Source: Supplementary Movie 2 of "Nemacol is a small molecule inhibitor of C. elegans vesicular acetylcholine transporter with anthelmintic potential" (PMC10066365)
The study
The authors study a family of small synthetic molecules, which they call Nemacol, and test how these compounds act on free-living and parasitic nematodes, using the behaviour of the worm Caenorhabditis elegans as a main readout.

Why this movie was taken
It documents the behaviour of treated worms, before and during prodding. Three wild-type young adult hermaphrodites lie on agar medium containing 60 µM Nemacol-1 and 1% DMSO (the solvent), with a lawn of OP50 E. coli bacteria as food. They had been on this medium for 60 minutes. During the movie the animals are prodded on the head; the paper's behavioural tests use a platinum wire for this. It is a single greyscale view with no fluorescent marker and no untreated animals in the same field; a control animal on 1% DMSO is in a separate movie. Printed scale bar 100 µm. No clock is printed and the frame interval is not stated.

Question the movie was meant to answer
How do worms exposed to Nemacol-1 hold and move their bodies, before and after a touch on the head?

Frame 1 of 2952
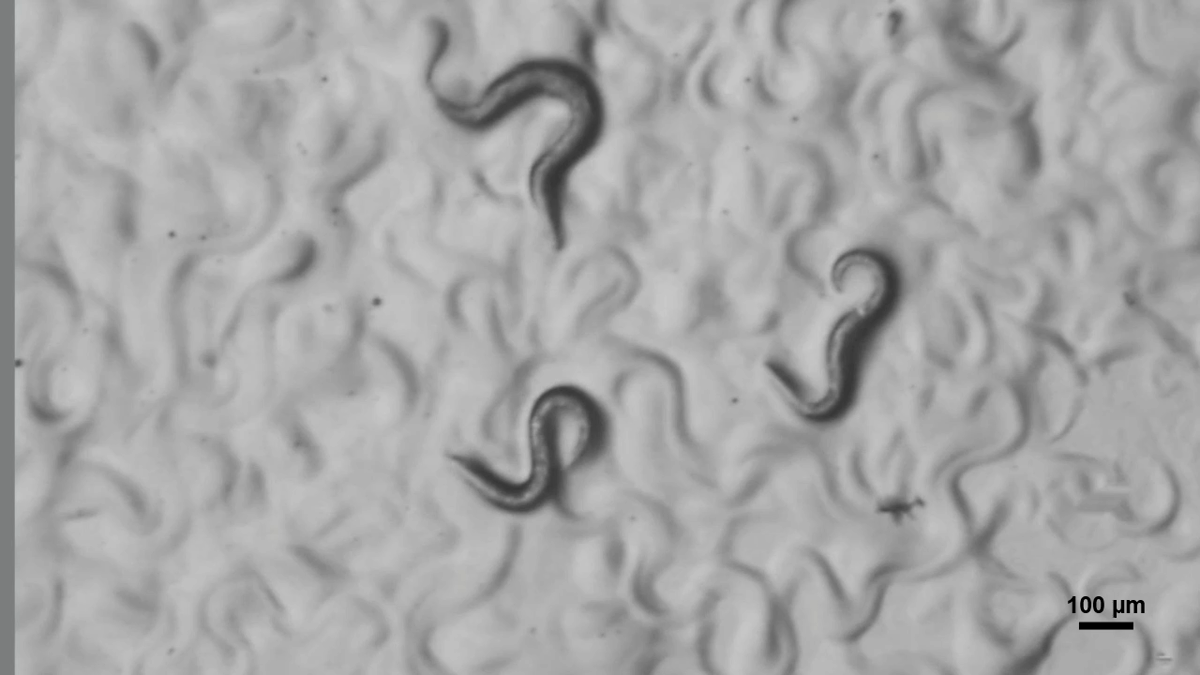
Three young adult hermaphrodites lie on the bacterial lawn, and the system under test is the circuit that turns touch into movement. A worm on agar lies on its side and crawls by passing dorsoventral bends along its body. In other work, cholinergic motor neurons contract body-wall muscle on one side while GABA neurons relax the opposite side; B-type motor neurons drive forward crawling and A-type drive backing. Head touch excites mechanosensory neurons, which act through command interneurons such as AVA and AVD, so a healthy animal quickly reverses. The prod therefore asks whether exposed worms can still sense touch and organise a coordinated escape.

After 60 minutes on Nemacol-1, all three animals hold strong bends: one folds into a loop with the body nearly meeting itself, another hooks one end tightly, and the third makes a deep S. This is more curved than typical crawling and suggests poorly balanced dorsal and ventral muscle drive, possibly from disturbed neuromuscular signalling, though a normal deep turn could look similar in one animal. Curved tracks through the lawn show that worms have crawled here, but not when. One still image cannot separate a held posture from a passing one, or show paralysis.

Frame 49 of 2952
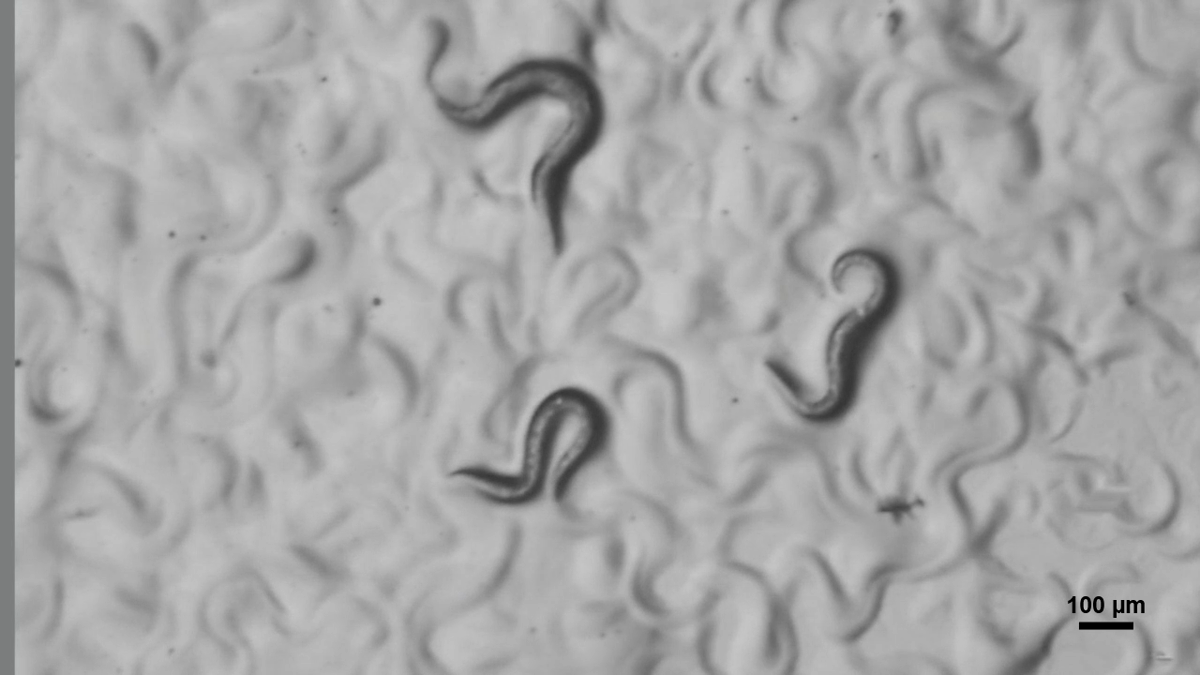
The lower animal moves without any prod in view, so its motor neurons and body-wall muscles still work at least partly after an hour on Nemacol-1. Its tapered end, probably the tail, swings toward the ventral or dorsal side first. The opposite, blunter end, probably the head, then comes away from the midbody and opens the fold, so opposing muscles there must have shortened or the contracted side relaxed. The body reshapes almost in place, and no bend visibly travels along it to produce crawling. Weak or poorly coordinated motor output would explain this, as would an ordinary slow turn or a pause on food.

The other two worms keep their hooked and S-shaped bends, apart from a slight extension of the upper worm's tapered end. Over this interval their curves are therefore held rather than passing. That fits sustained, uneven muscle tone, but quiescence is also possible, and the unstated frame interval leaves the duration unknown. Touch responsiveness is still untested.

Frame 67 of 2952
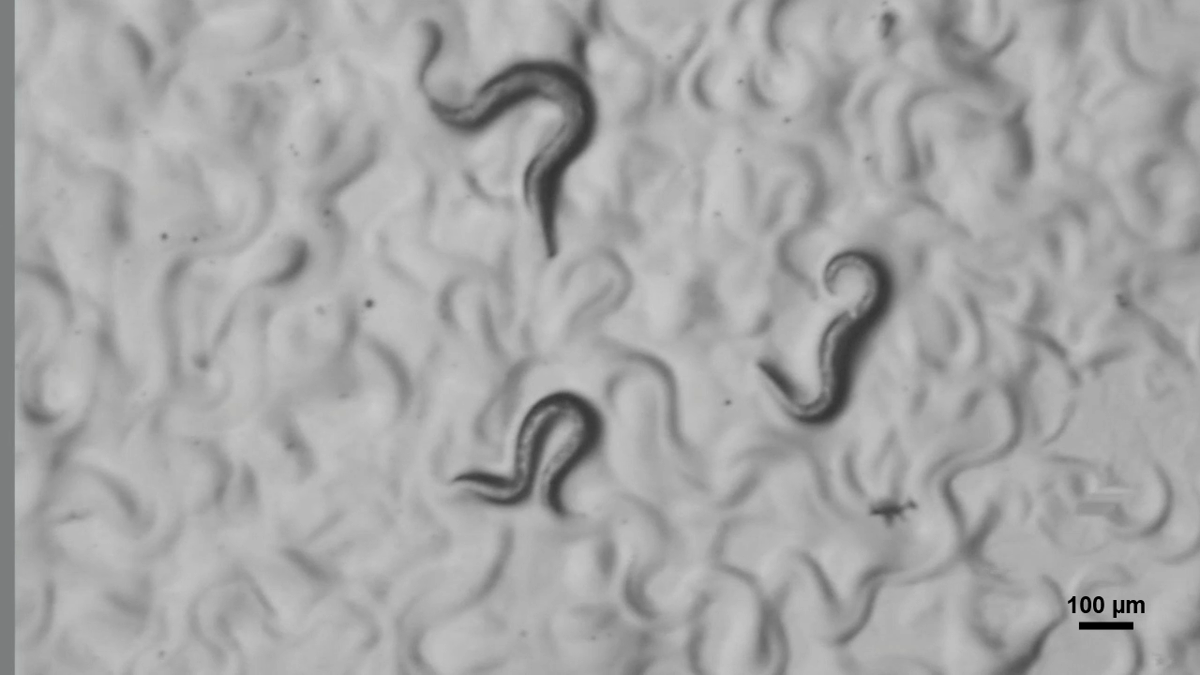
The lower worm now makes a small, coordinated movement along its own body axis, still without a prod in view. Its blunter, probably head, end pushes farther out of the fold, and the tapered end is then drawn in toward the body, while the main bends stay almost fixed on the lawn. Body segments are therefore passing through stationary bends, which is how a worm crawls: relative to the body, the bends travel backward. This qualifies my earlier impression that it only reshapes in place. If the blunt end is the head, this is forward motion, probably driven by B-type motor neurons, but the advance is only a few hundredths of a millimetre, far less than a body length.

The other two worms keep their hook and S-shape and shift only with the whole field, as the debris does. Their held curves still fit either abnormal muscle tone or quiescence, and touch remains untested.

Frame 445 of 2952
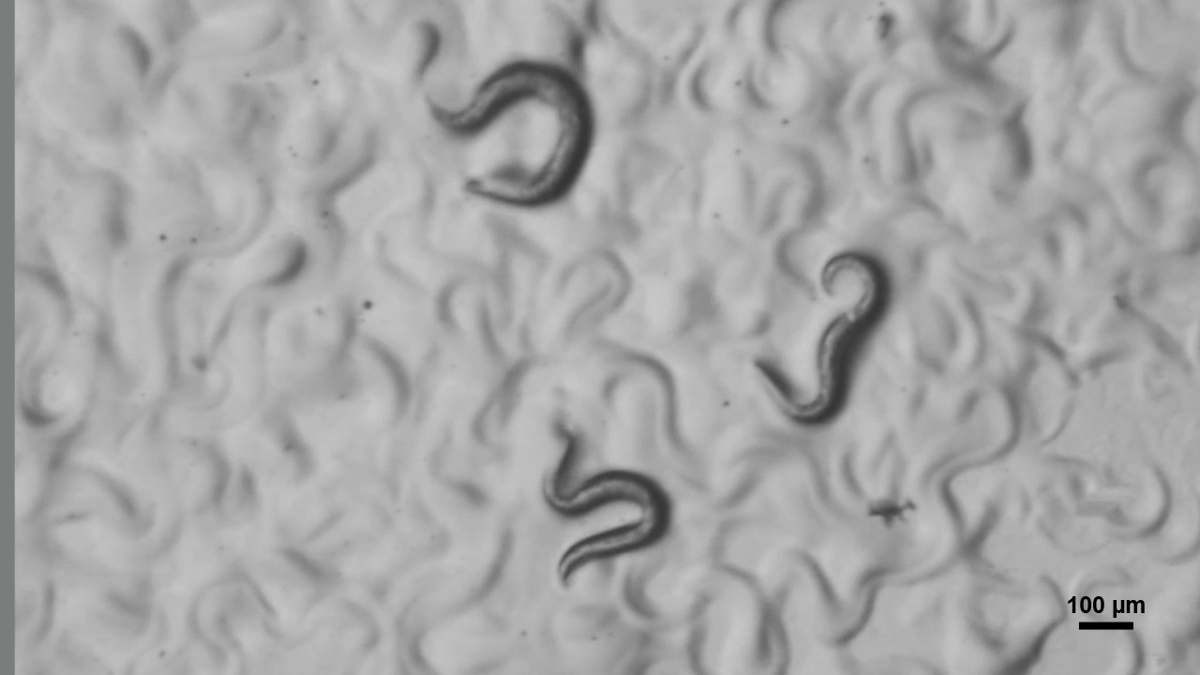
The lower worm is now clearly crawling, so its motor circuit can still generate and pass bends along the body without a touch. Its leading, probably head, end emerges from the fold, makes one turn and then the opposite turn, and the body threads through these bends while the tail end follows over the old loop. It covers most of a body length, mainly in the first half of the interval, then slows and stays tightly folded. This weakens my suggestion of feeble or uncoordinated output in this animal: alternating dorsal and ventral contraction works, probably through forward-driving B-type motor neurons, though its bends remain deep.

The upper worm starts later: one end swings inward, turning its hook into a C, while the rest of the body stays in place. That is local muscle activity without propulsion. The right-hand worm keeps its S-shape throughout, consistent with sustained tone, paralysis or quiescence. No prod has appeared, so touch sensitivity remains untested.

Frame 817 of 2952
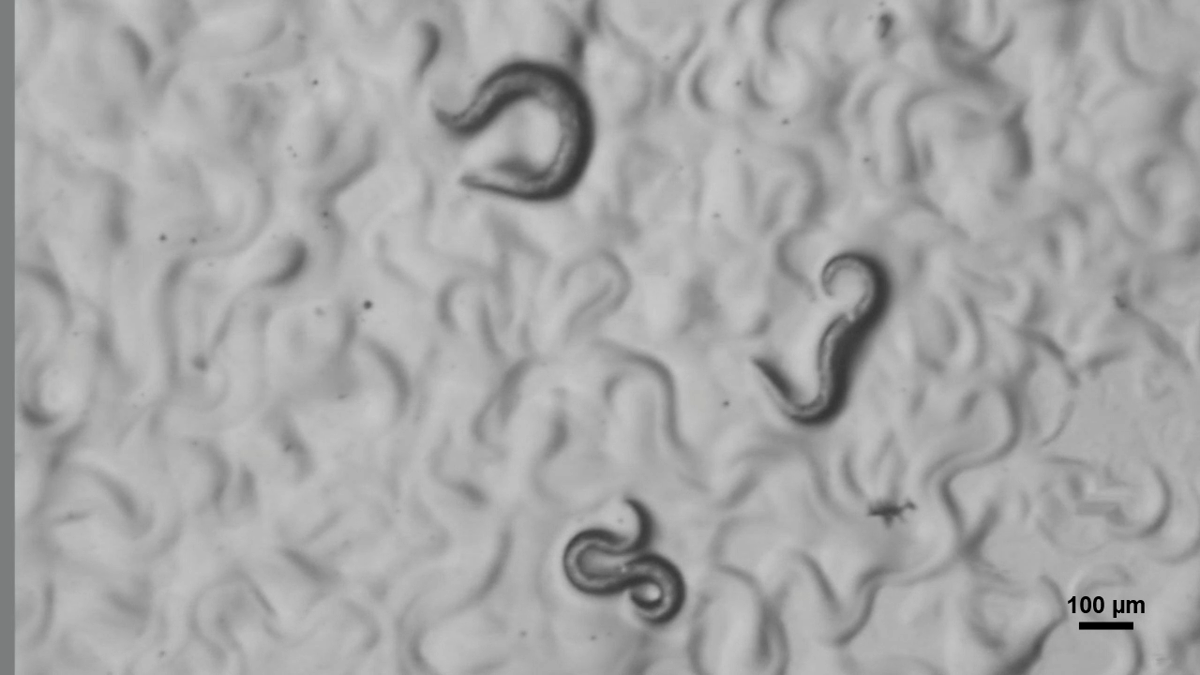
The lower worm keeps crawling in the same style, but its bends deepen until it coils on itself. Its blunter leading end, probably the head, curls round and advances while the tapered tail end is drawn along behind, so bends still pass through the body in order. It covers somewhat under half a body length, mostly early; then the leading end keeps turning to the same side, closes into a small ring, and progress almost stops while the rest tightens into a compact S. The motor circuit can therefore start and propagate a wave, but bend depth seems poorly limited, which wastes muscle work as coiling rather than thrust. In other work, mutants with weak acetylcholine signalling also coil; similar disruption is possible here, though not shown.

The upper worm shifts its lower end only slightly inward, and the right-hand worm stays fixed. No prod has appeared, so paralysis and quiescence remain unresolved for that animal.

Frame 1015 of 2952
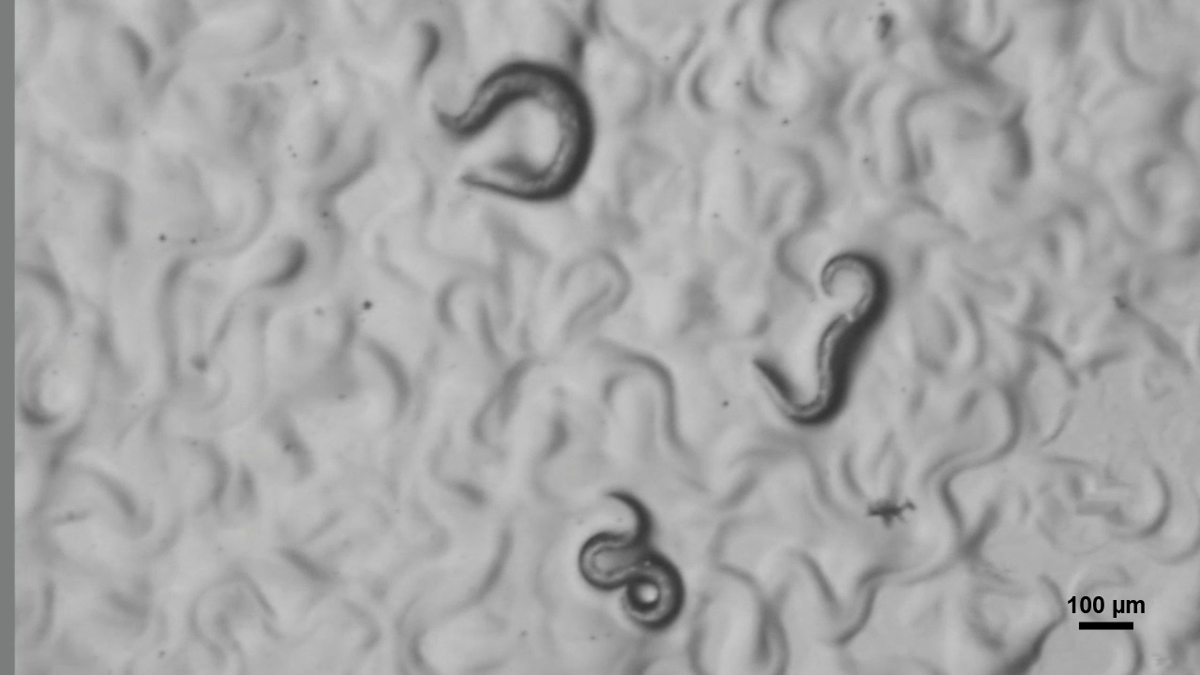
The lower worm stops advancing and tightens its coil. Its tapered, probably tail, end pushes outward by a few hundredths of a millimetre and curls over, while the midbody loop narrows and the head-end ring rounds up and closes against the body. Most of this happens in the first half of the interval, then the shape nearly holds. Because the tail end moves away from the coil rather than being drawn after it, forward crawling has paused. This could be a slight spontaneous backward slide, perhaps through A-type motor neurons, or just body length redistributed as the midbody bend contracts. The persistent ring means muscle on one side of the head region stays shortened, which fits poorly balanced dorsal and ventral drive, although a prolonged turn could also produce it.

The upper and right-hand worms keep their C and S postures, and no prod has appeared. Their stillness alone still cannot separate paralysis or sustained tone from quiescence.

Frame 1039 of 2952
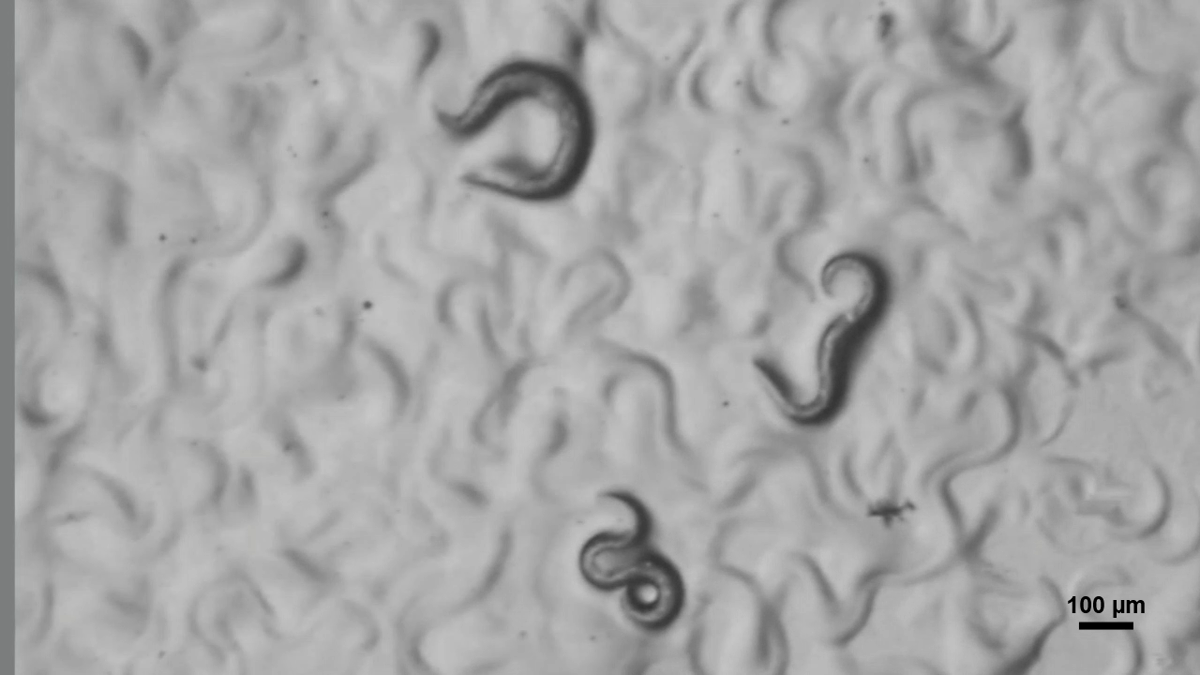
All three worms now hold their postures with no visible change, including the lower animal, whose head-end ring, narrowed midbody loop and curled tail end stay closed. Its coil has therefore gone from forming to being held, with no bend travelling along the body and no return to forward or backward crawling. Holding such a tight shape probably needs continued one-sided muscle tone, although the surface film that presses a worm to agar could help keep a relaxed body in place.

Because this same animal crawled earlier, its stillness shows that a motionless, strongly bent worm here need not have lost its ability to move. The same caution applies to the C-shaped upper worm and the S-shaped right-hand worm. The interval is short, so an ordinary pause remains possible, and with no prod yet, touch response is still untested.

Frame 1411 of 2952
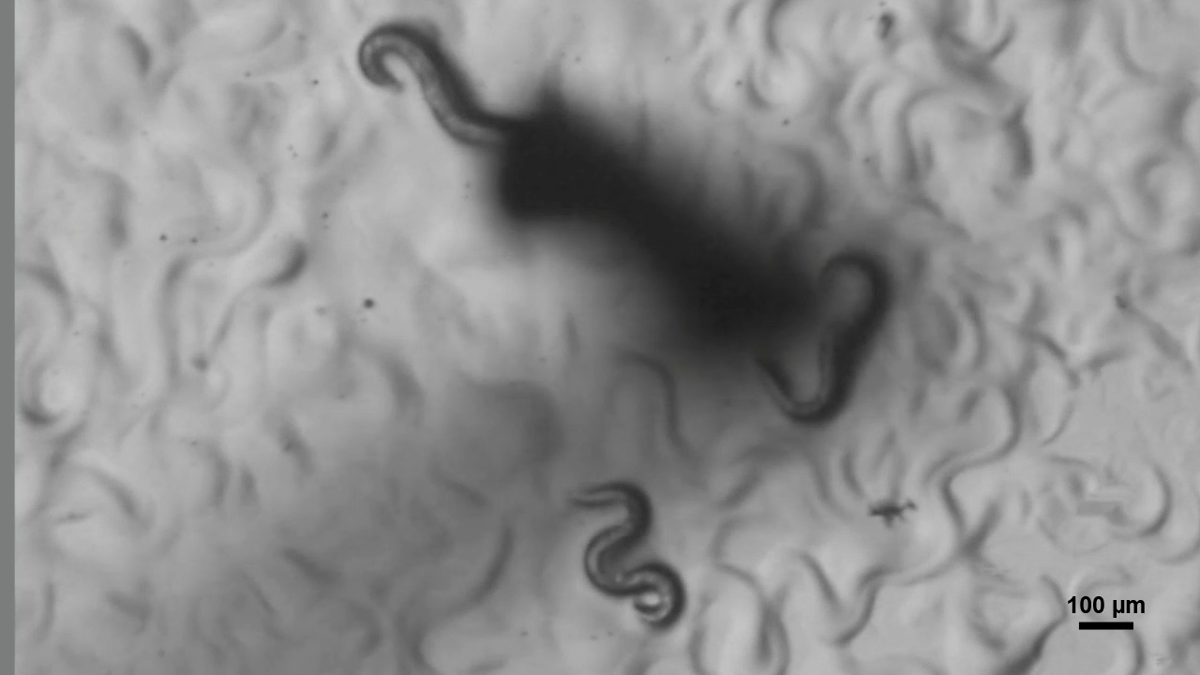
The wire enters the field, and the upper worm answers with a coordinated withdrawal, so its motor circuit was not paralysed despite the long-held C. Its lower end meets the wire at about frame 1246; within some 20 frames the opposite end pushes outward and the touched end is drawn in, as the C opens into alternating bends. Once open, the touched end shows a rounded tip, so it is probably the head. This is then a reversal, which in other work follows when head touch excites the AVD and AVA command neurons (PMC3614513), with A-type motor neurons driving the muscle. The wire later presses on the same half and straightens it, so part of the final shape is passive, but the leading end, away from the tool, curls into a hook.

The lower worm was already easing its outer end outward before the wire came near. While the blurred wire passes over or beside it, that end slides further and the midbody loop opens, so touch is not needed for the loosening but may add to it; its deep bends persist. The right-hand worm keeps its S-shape beneath the wire's blurred outline, but without visible contact this is not evidence of touch insensitivity.

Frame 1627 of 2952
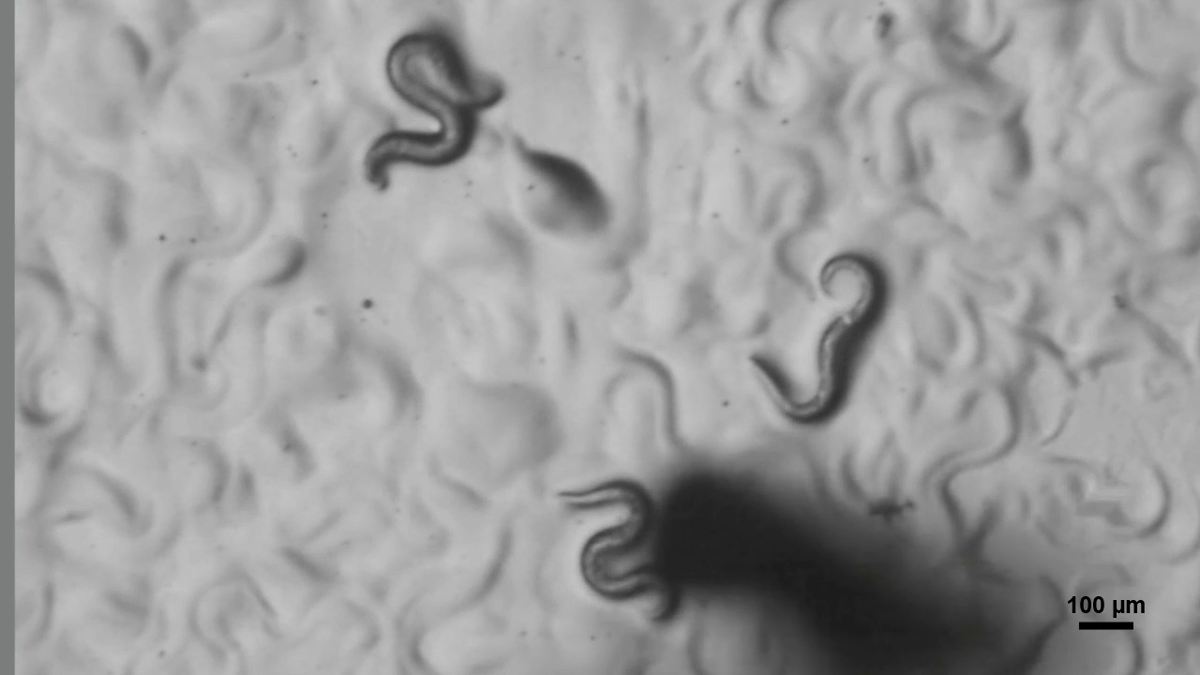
The upper worm keeps withdrawing in the direction it started. Its hooked end leads, turning one way and then the other, while the end first touched by the wire is drawn in behind and the body threads into a loop and then a deep S. As the leading end curls round, its tip narrows to a fine point, as a tail does, so this is probably a prolonged reversal driven by A-type motor neurons. Most of the change comes while the wire is over or beside it, but the leading end is still extending after the wire has gone. That makes passive dragging an inadequate explanation and suggests sustained motor output after the stimulus. Bends pass along the body in order, yet they are so deep that the animal folds up and gains little distance.

The lower worm slowly uncoils with no wire touching it: its ring opens into a hook and its outer end creeps outward by about 20 µm before the tool comes alongside near the end of the interval. Its coil was therefore held rather than locked, and this loosening is its own slow movement or easing of muscle tone, not a touch response. The right-hand worm holds its S-shape, still without a clear touch.

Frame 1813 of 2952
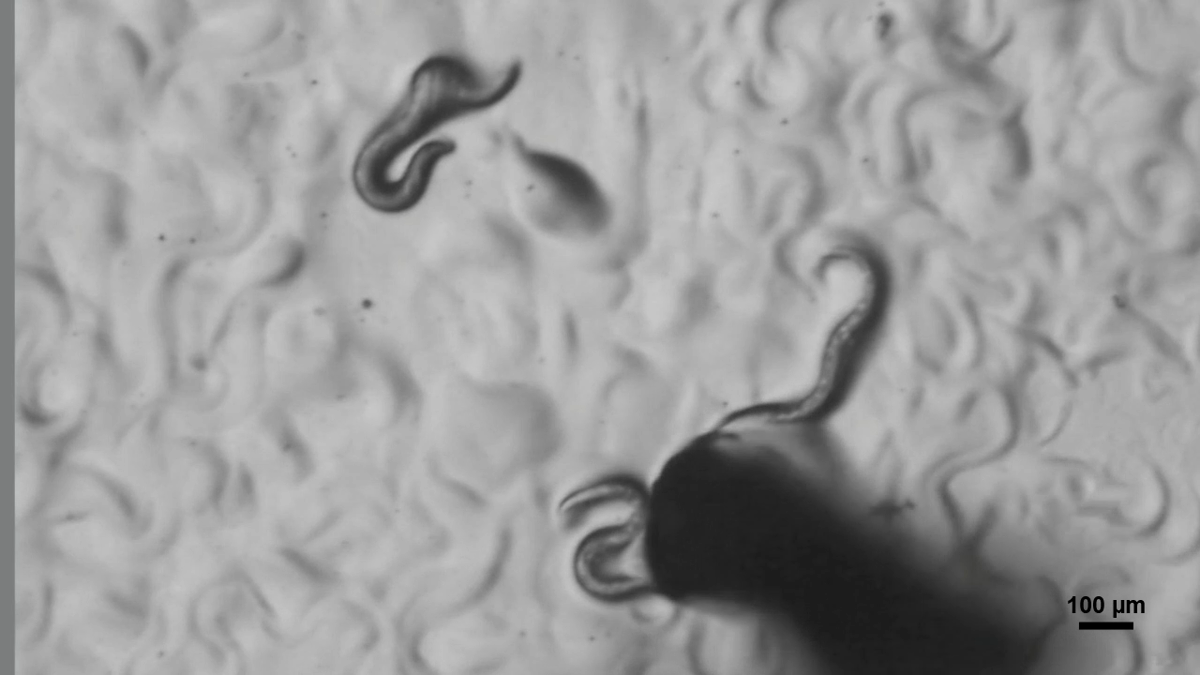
The right-hand worm finally meets the wire, and its long-held S opens a little after the tool has left it. The wire first covers its lower half and swings the lower end from upturned to extended. Once the wire is clear, the hook at the far end springs open, and over the next 40 or so frames the body straightens and the lower tip extends by about 70 µm; the far end then curls again. Because this starts after contact and includes the untouched end, it may be a brief active response, although late release from the surface film is possible. It is no escape: no bends travel along the body. When the wire returns, the lower end is bent along the tool, probably pulled by the wire or its liquid film. The posture is therefore not rigid, but touch sensing, command neurons or motor output could be impaired.

The upper worm keeps feeding its body into a U with no wire nearby, so its motor drive persists. The end that leads had narrowed to a fine point in its earlier turn, so continued reversal remains likelier than forward escape.

The lower worm stays deeply bent, its outer tapered end curling as the wire returns.

